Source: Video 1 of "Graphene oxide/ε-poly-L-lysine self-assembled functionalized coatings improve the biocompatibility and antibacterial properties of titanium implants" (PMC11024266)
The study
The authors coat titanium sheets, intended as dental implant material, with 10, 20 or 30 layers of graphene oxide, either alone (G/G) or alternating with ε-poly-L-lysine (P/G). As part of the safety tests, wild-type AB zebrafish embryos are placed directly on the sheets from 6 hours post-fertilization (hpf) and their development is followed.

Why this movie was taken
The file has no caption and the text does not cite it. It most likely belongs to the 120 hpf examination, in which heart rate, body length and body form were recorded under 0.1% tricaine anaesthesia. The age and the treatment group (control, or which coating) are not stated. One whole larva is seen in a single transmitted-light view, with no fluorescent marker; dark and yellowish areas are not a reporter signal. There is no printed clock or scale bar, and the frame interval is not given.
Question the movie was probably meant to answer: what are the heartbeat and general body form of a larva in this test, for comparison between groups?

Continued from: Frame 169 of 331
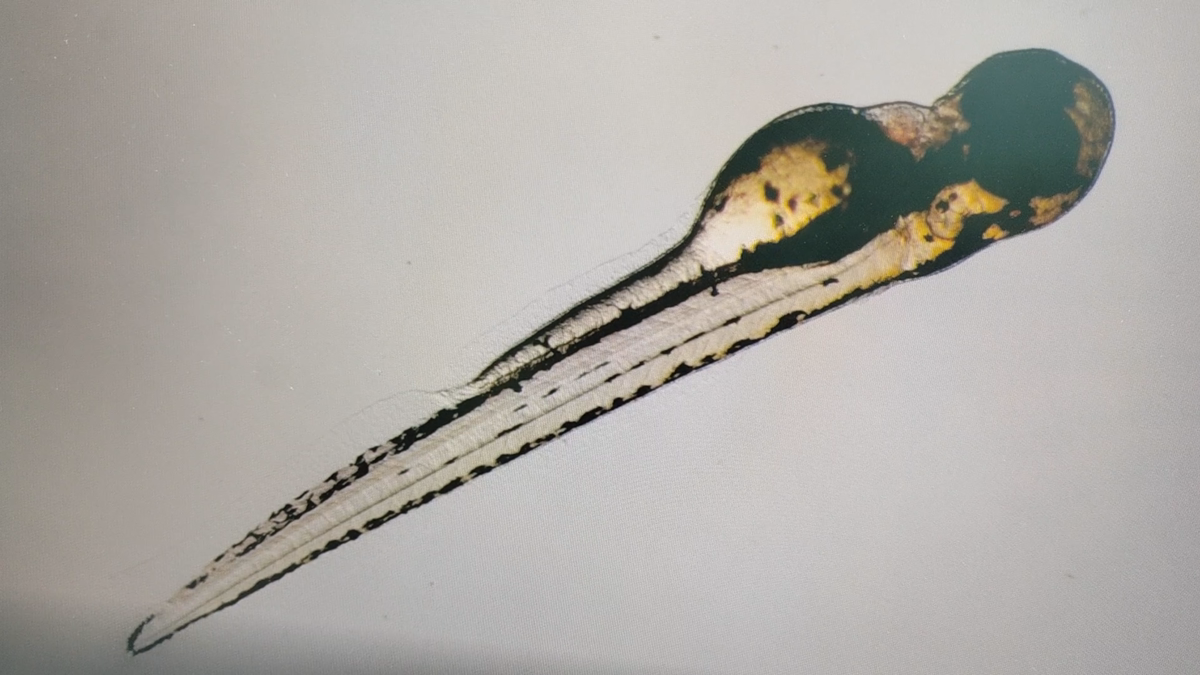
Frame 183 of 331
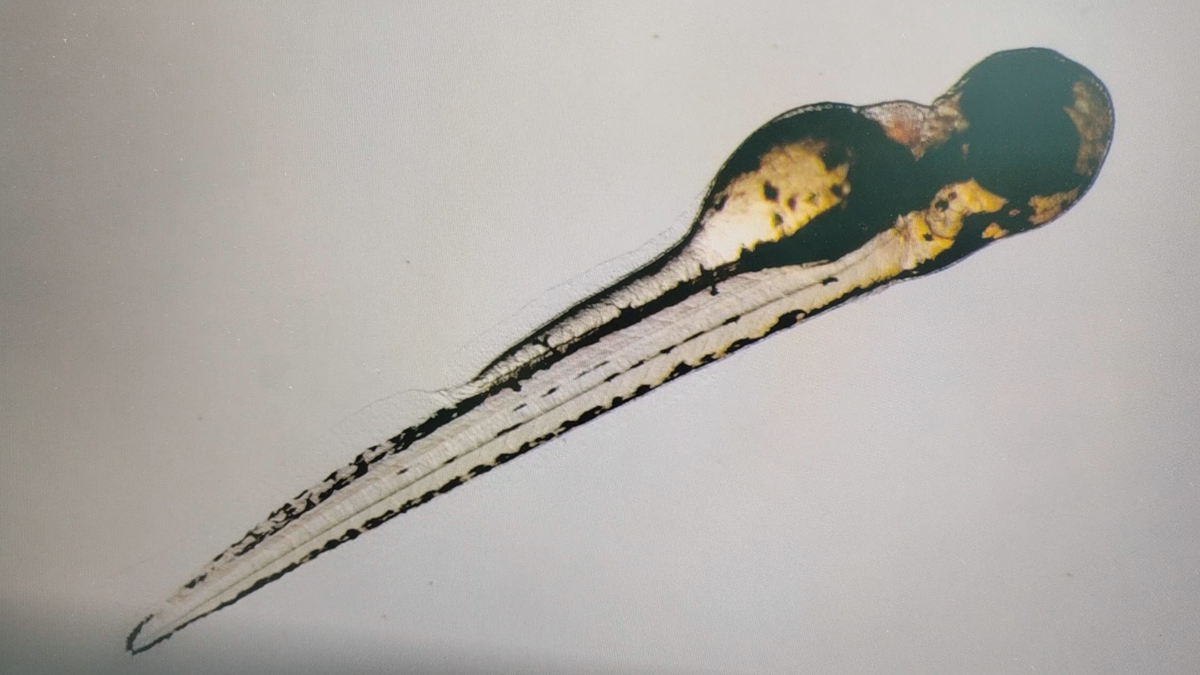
The heart is seen first full, then empty, in its outer region. Red cells fill the region toward the belly strongly from frame 170, and the deep edge beside the yolk clears, so blood that lay deep at the last note has probably been passed on by the atrium into the relaxed ventricle. At 182 two pictures briefly mix, and at 183 the outer part is pale with a strong, deeper pocket. Probably the ventricle has contracted, as calcium release shortens its wall and ejects blood, while the relaxed atrium took in venous return. The valve and chamber walls are still unresolved.

The filled picture lasts about 12 frames only because the monitor held it. It does not mean a long filled phase, a slow heart or an effect of tricaine.

The yolk, trunk and space around the heart do not visibly change.

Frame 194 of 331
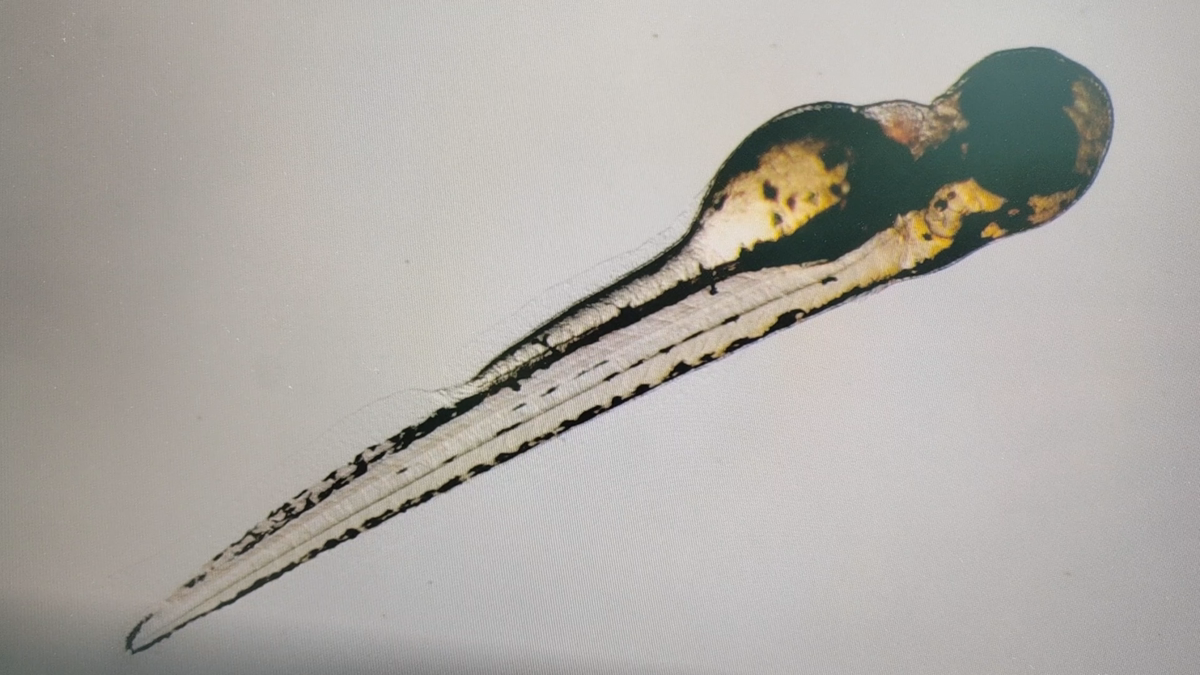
The heart shows no refilling in this stretch. Red cells stay in the deeper pocket beside the yolk, with the region toward the belly pale, from frame 184 to 194, because the monitor holds the picture that appeared at 183. The state shown is probably a contracted ventricle beside a filled atrium, though the boundary is unresolved.

No length of emptying or filling can be read from it, so rate and regularity remain open. The yolk, trunk and space around the heart do not visibly change.

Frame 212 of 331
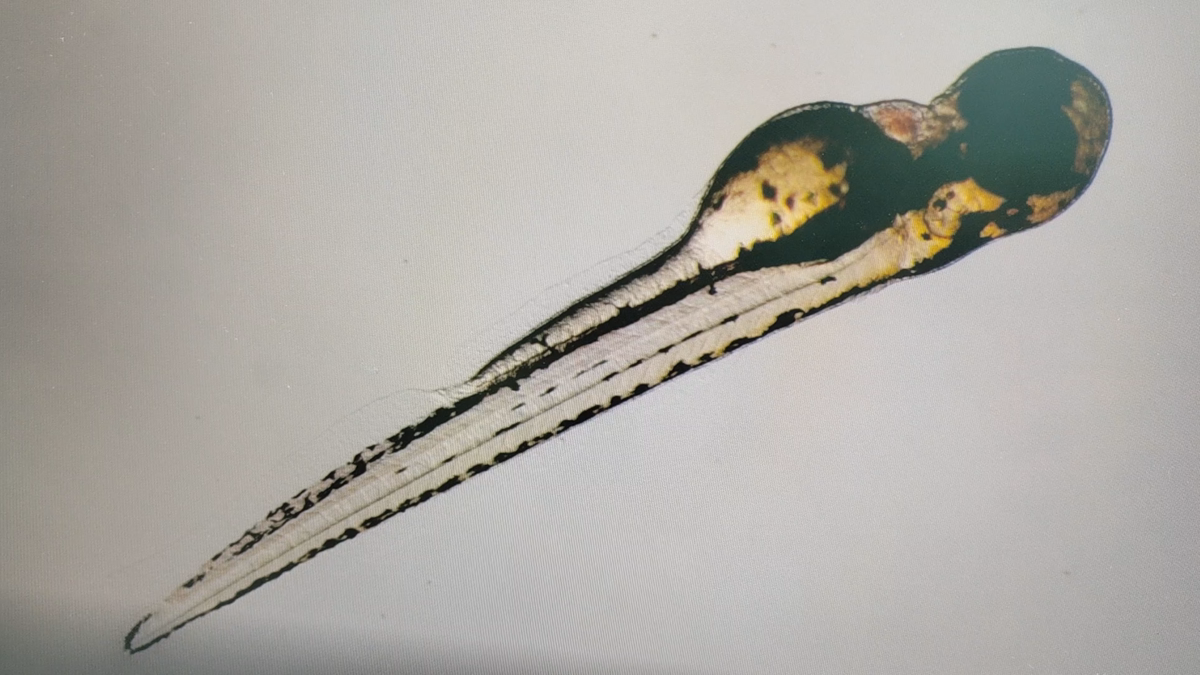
The heart passes from an emptied to a filled outer region. In the picture from frame 195 red cells are paler and more spread, still mainly deep beside the yolk, with the belly side pale. From 205 they fill the outer region strongly and the deep edge clears, and this lasts to 212. Probably the ventricle has relaxed and accepted the blood the atrium held, although neither wall nor valve is resolved.

The dense deep pocket of the previous picture, this paler spread and the filled outer region would make a natural order of atrial filling, transfer and ventricular filling. They may still come from different beats, because a renewal comes only about every 11 frames. Spacing between such pictures is therefore not a beat interval.

The yolk, trunk and space around the heart do not visibly change.

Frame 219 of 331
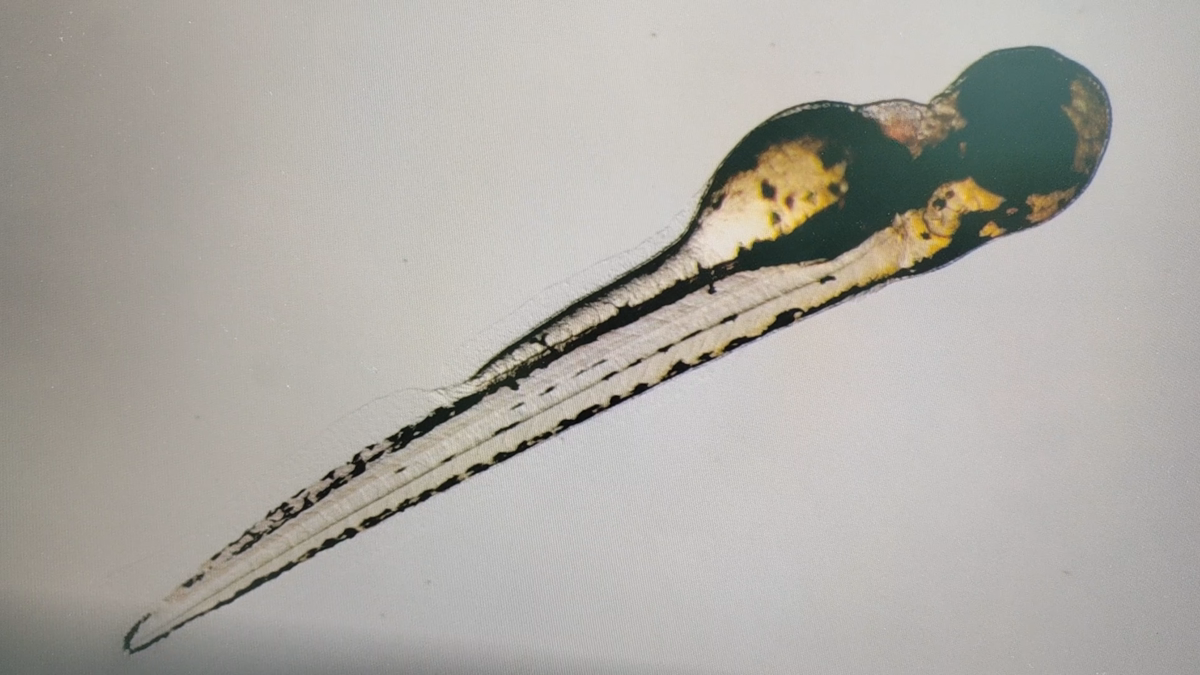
The heart is seen filled and then emptied in its outer region. Red cells keep the patch toward the belly through frame 217, where a faint mixture of pictures appears. By 218 that part is pale and blood lies deeper beside the yolk, where it remains in 219. Probably an action potential has spread through the ventricle and calcium release shortened its wall, while the relaxed atrium took in venous blood. Valve and chamber walls remain unresolved.

The one-frame switch is the monitor changing pictures, not the speed of ejection; the two pictures are about 13 frames apart, so the contraction between them could have taken any shorter time. The spacing from earlier emptyings says nothing about rhythm for the same reason.

The yolk, trunk and space around the heart do not visibly change.

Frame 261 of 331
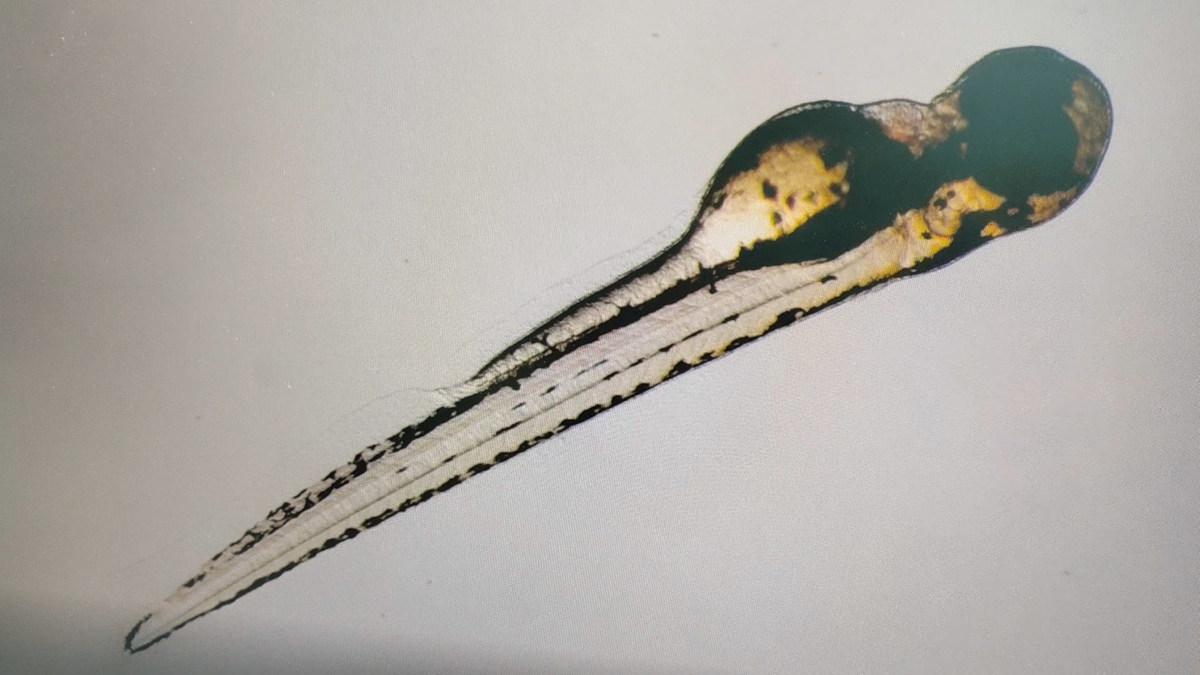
The heart keeps cycling, seen at four moments. Red cells lie in the deeper pocket up to frame 229, spread more thinly over both regions from 230, and from 238 form a dense, compact mass reaching from the deep pocket up into the outer region. From 250 the outer part is pale and only a weak pocket remains, to 261. The mass spanning both regions is probably blood passing between atrium and ventricle, and the last picture an emptied ventricle beside an atrium only starting to fill. Chamber walls and valve are still unresolved.

Matching views within each held picture are the same moment, so they neither show that the heart held a state nor test a cycle length.

The space around the heart does not swell, and the trunk stays straight and still.

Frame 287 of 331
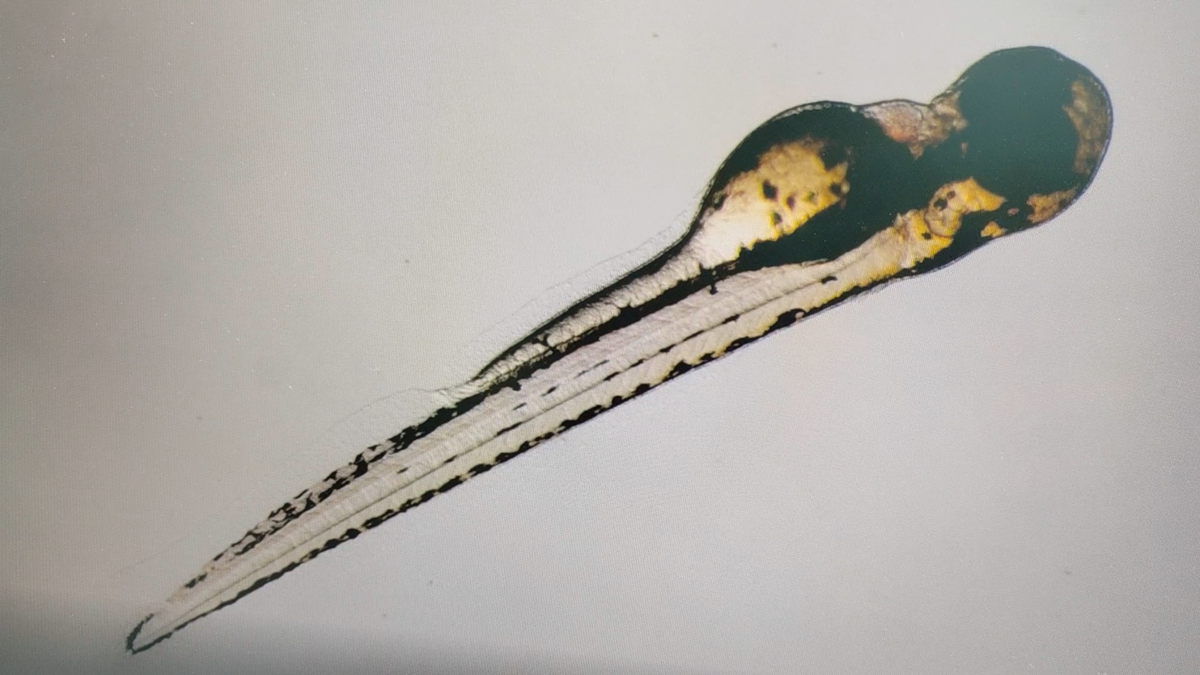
The heart goes through another exchange between its two regions. The outer region is pale at first; from frame 263 red cells spread broadly toward the belly. From 273 they form a compact, dense pocket beside the yolk with the belly side pale, and from 285 the pocket is weaker and more spread while the outer part stays pale. Probably the ventricle was part-filled, then had ejected while the relaxed atrium filled, and the atrium is less full in the last picture, but no valve or wall is resolved.

The pairs of states repeat those around frames 150 to 163, which supports the same two chambers working in alternation. How many beats lie between these pictures is not shown, so no cycle length or unevenness follows.

The yolk, trunk and space around the heart do not visibly change.

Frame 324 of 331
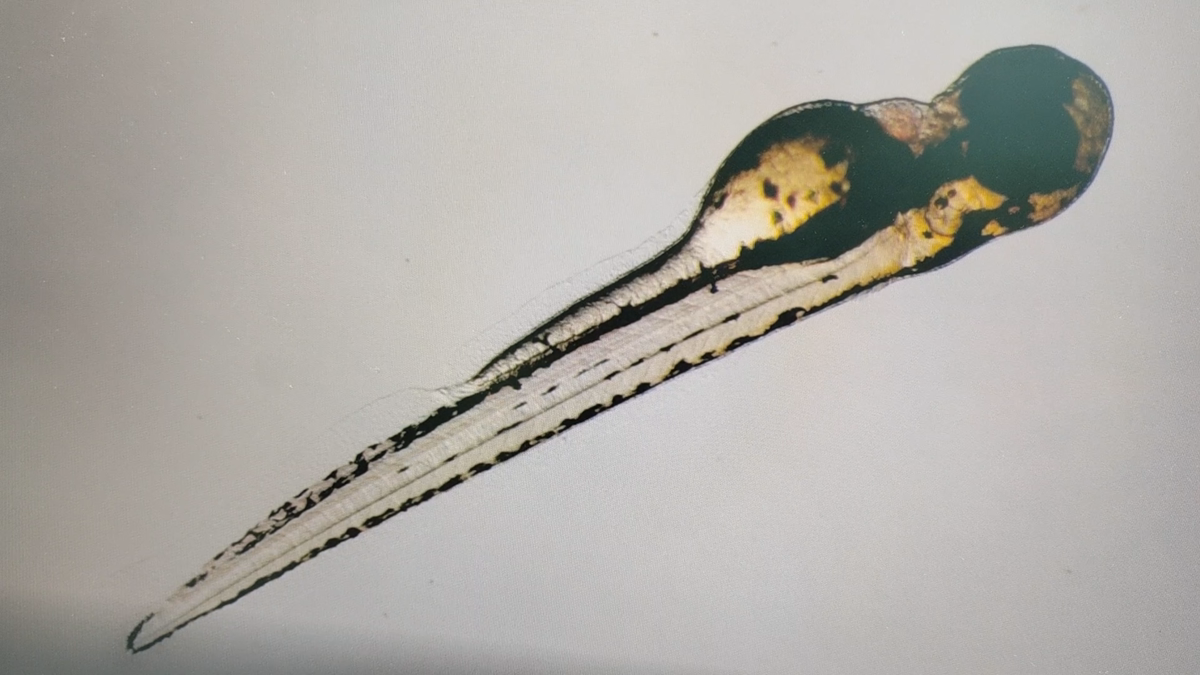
The heart is still moving blood between its regions close to the end of the movie, so its pacemaker activity has probably continued throughout. Red cells lie weakly and deep up to frame 297, fill the outer region toward the belly from 298, and lie in a deeper pocket from 305. From 318 they are somewhat more spread but still mainly deep, with the belly side mostly pale, to 324. Probably the ventricle is seen filled, then emptied while the atrium collects venous blood, and then at an early stage of refilling, but no valve or wall is resolved.

These states may belong to different beats. What they support is continued beating, not a normal or slowed rate.

The space around the heart shows no swelling and the trunk stays straight and still, so the largely normal body form holds. The yolk is no smaller, as expected in a short recording, so the age question remains open.

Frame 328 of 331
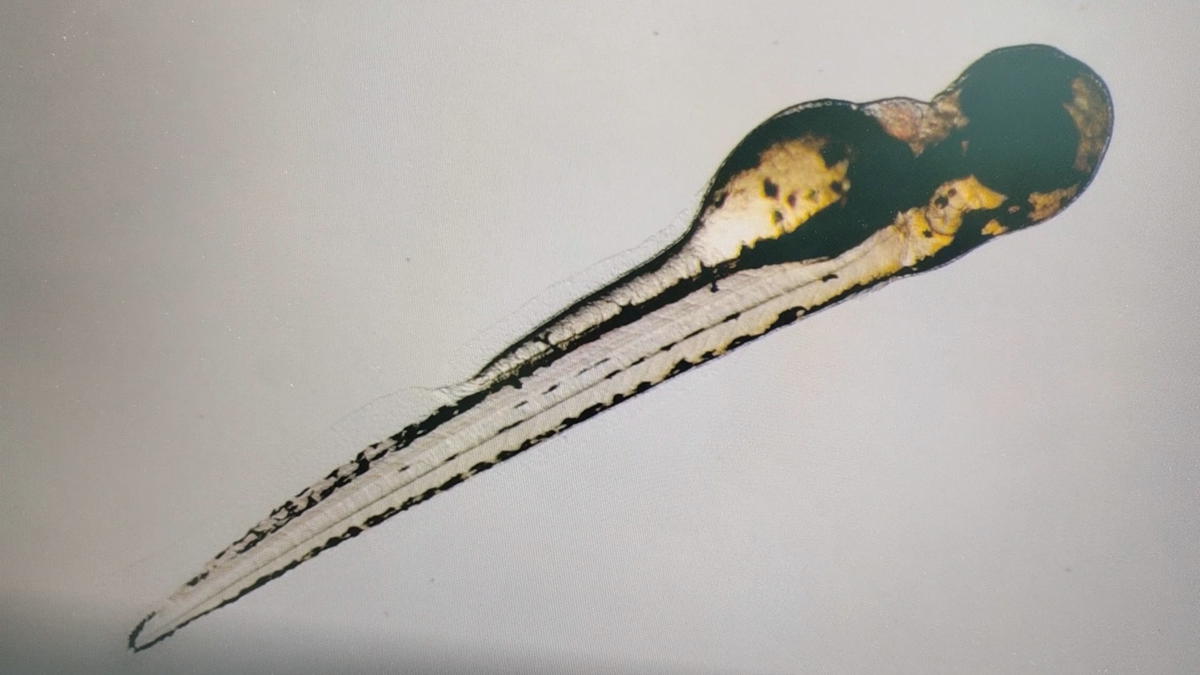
The heart does not visibly change across these frames, because the monitor still holds the picture from 318. Red cells lie mainly in the deeper part beside the yolk, spreading thinly outward, and the region toward the belly is mostly pale. This is probably a ventricle early in refilling, with blood still to come from the atrium, although the valve and chamber walls remain unresolved.

The stillness is neither a filled phase nor a pause in beating. The yolk, trunk and space around the heart keep their form; the slight drift moves the whole view.

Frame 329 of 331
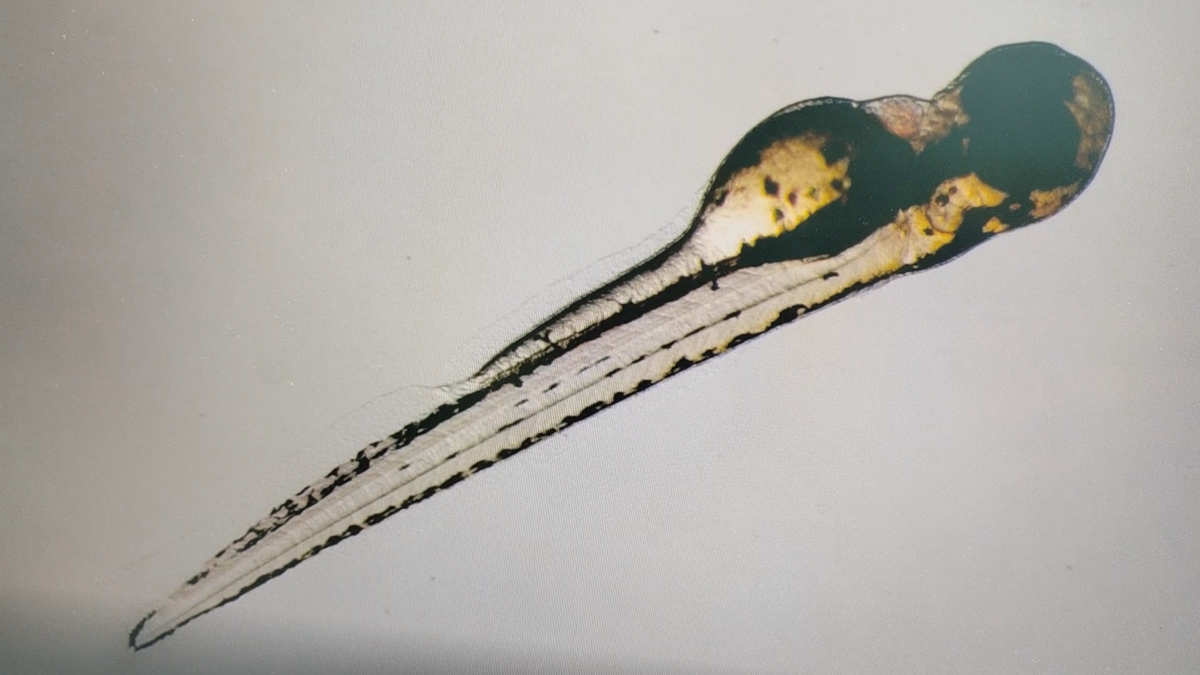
The heart looks the same in this frame, still in the picture held since 318: blood mainly deep beside the yolk and the region toward the belly mostly pale. The frame adds no new moment of the beat and says nothing about its phases, rate or regularity.

The yolk, trunk and space around the heart show no change in form, and the muscle does not twitch; the whole view has begun to shift.

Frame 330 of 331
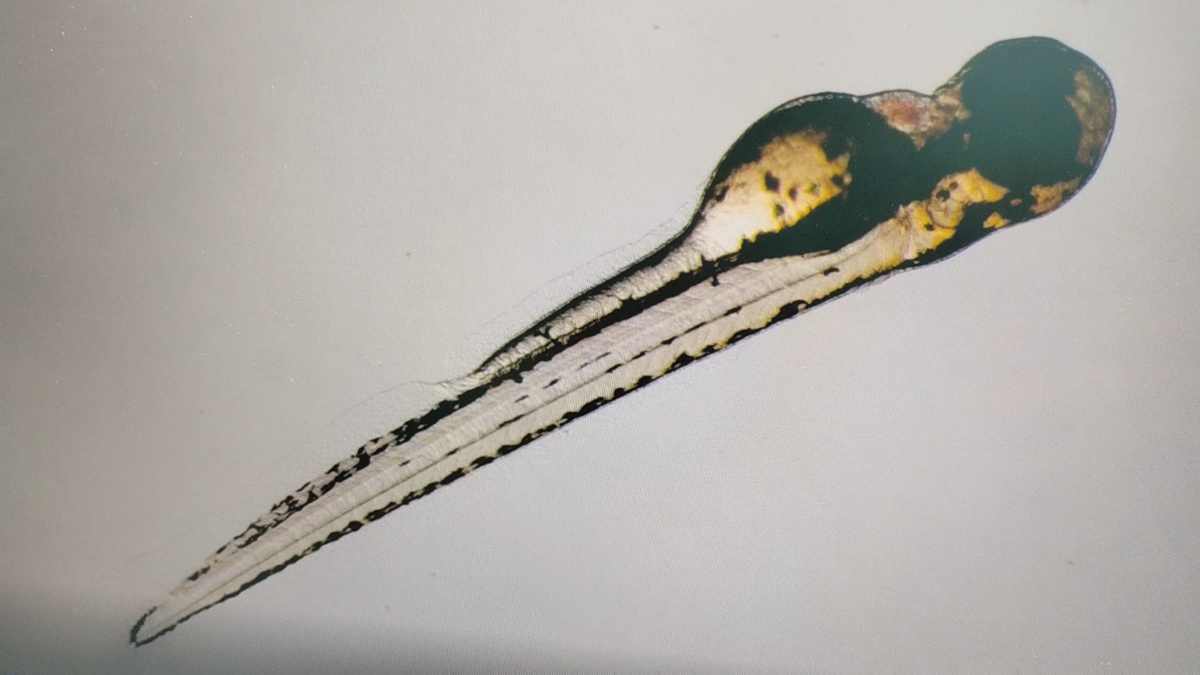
The heart's outer region is now clearly filled. As the monitor renews at this frame, red cells form a dense patch toward the belly, and the deep edge beside the yolk clears. The atrium has probably contracted and passed its blood through the open valve into the relaxed ventricle, which looks close to its fullest. Neither valve nor chamber wall is resolved, and the filling took place unseen at some point since the previous picture, so its speed is unknown.

The change is one of the large exchanges seen through the movie, not flicker. The larva shifts together with loose specks around it, so this is movement of the view, not a muscle twitch. Its straight trunk, yolk and the space around the heart keep their form.

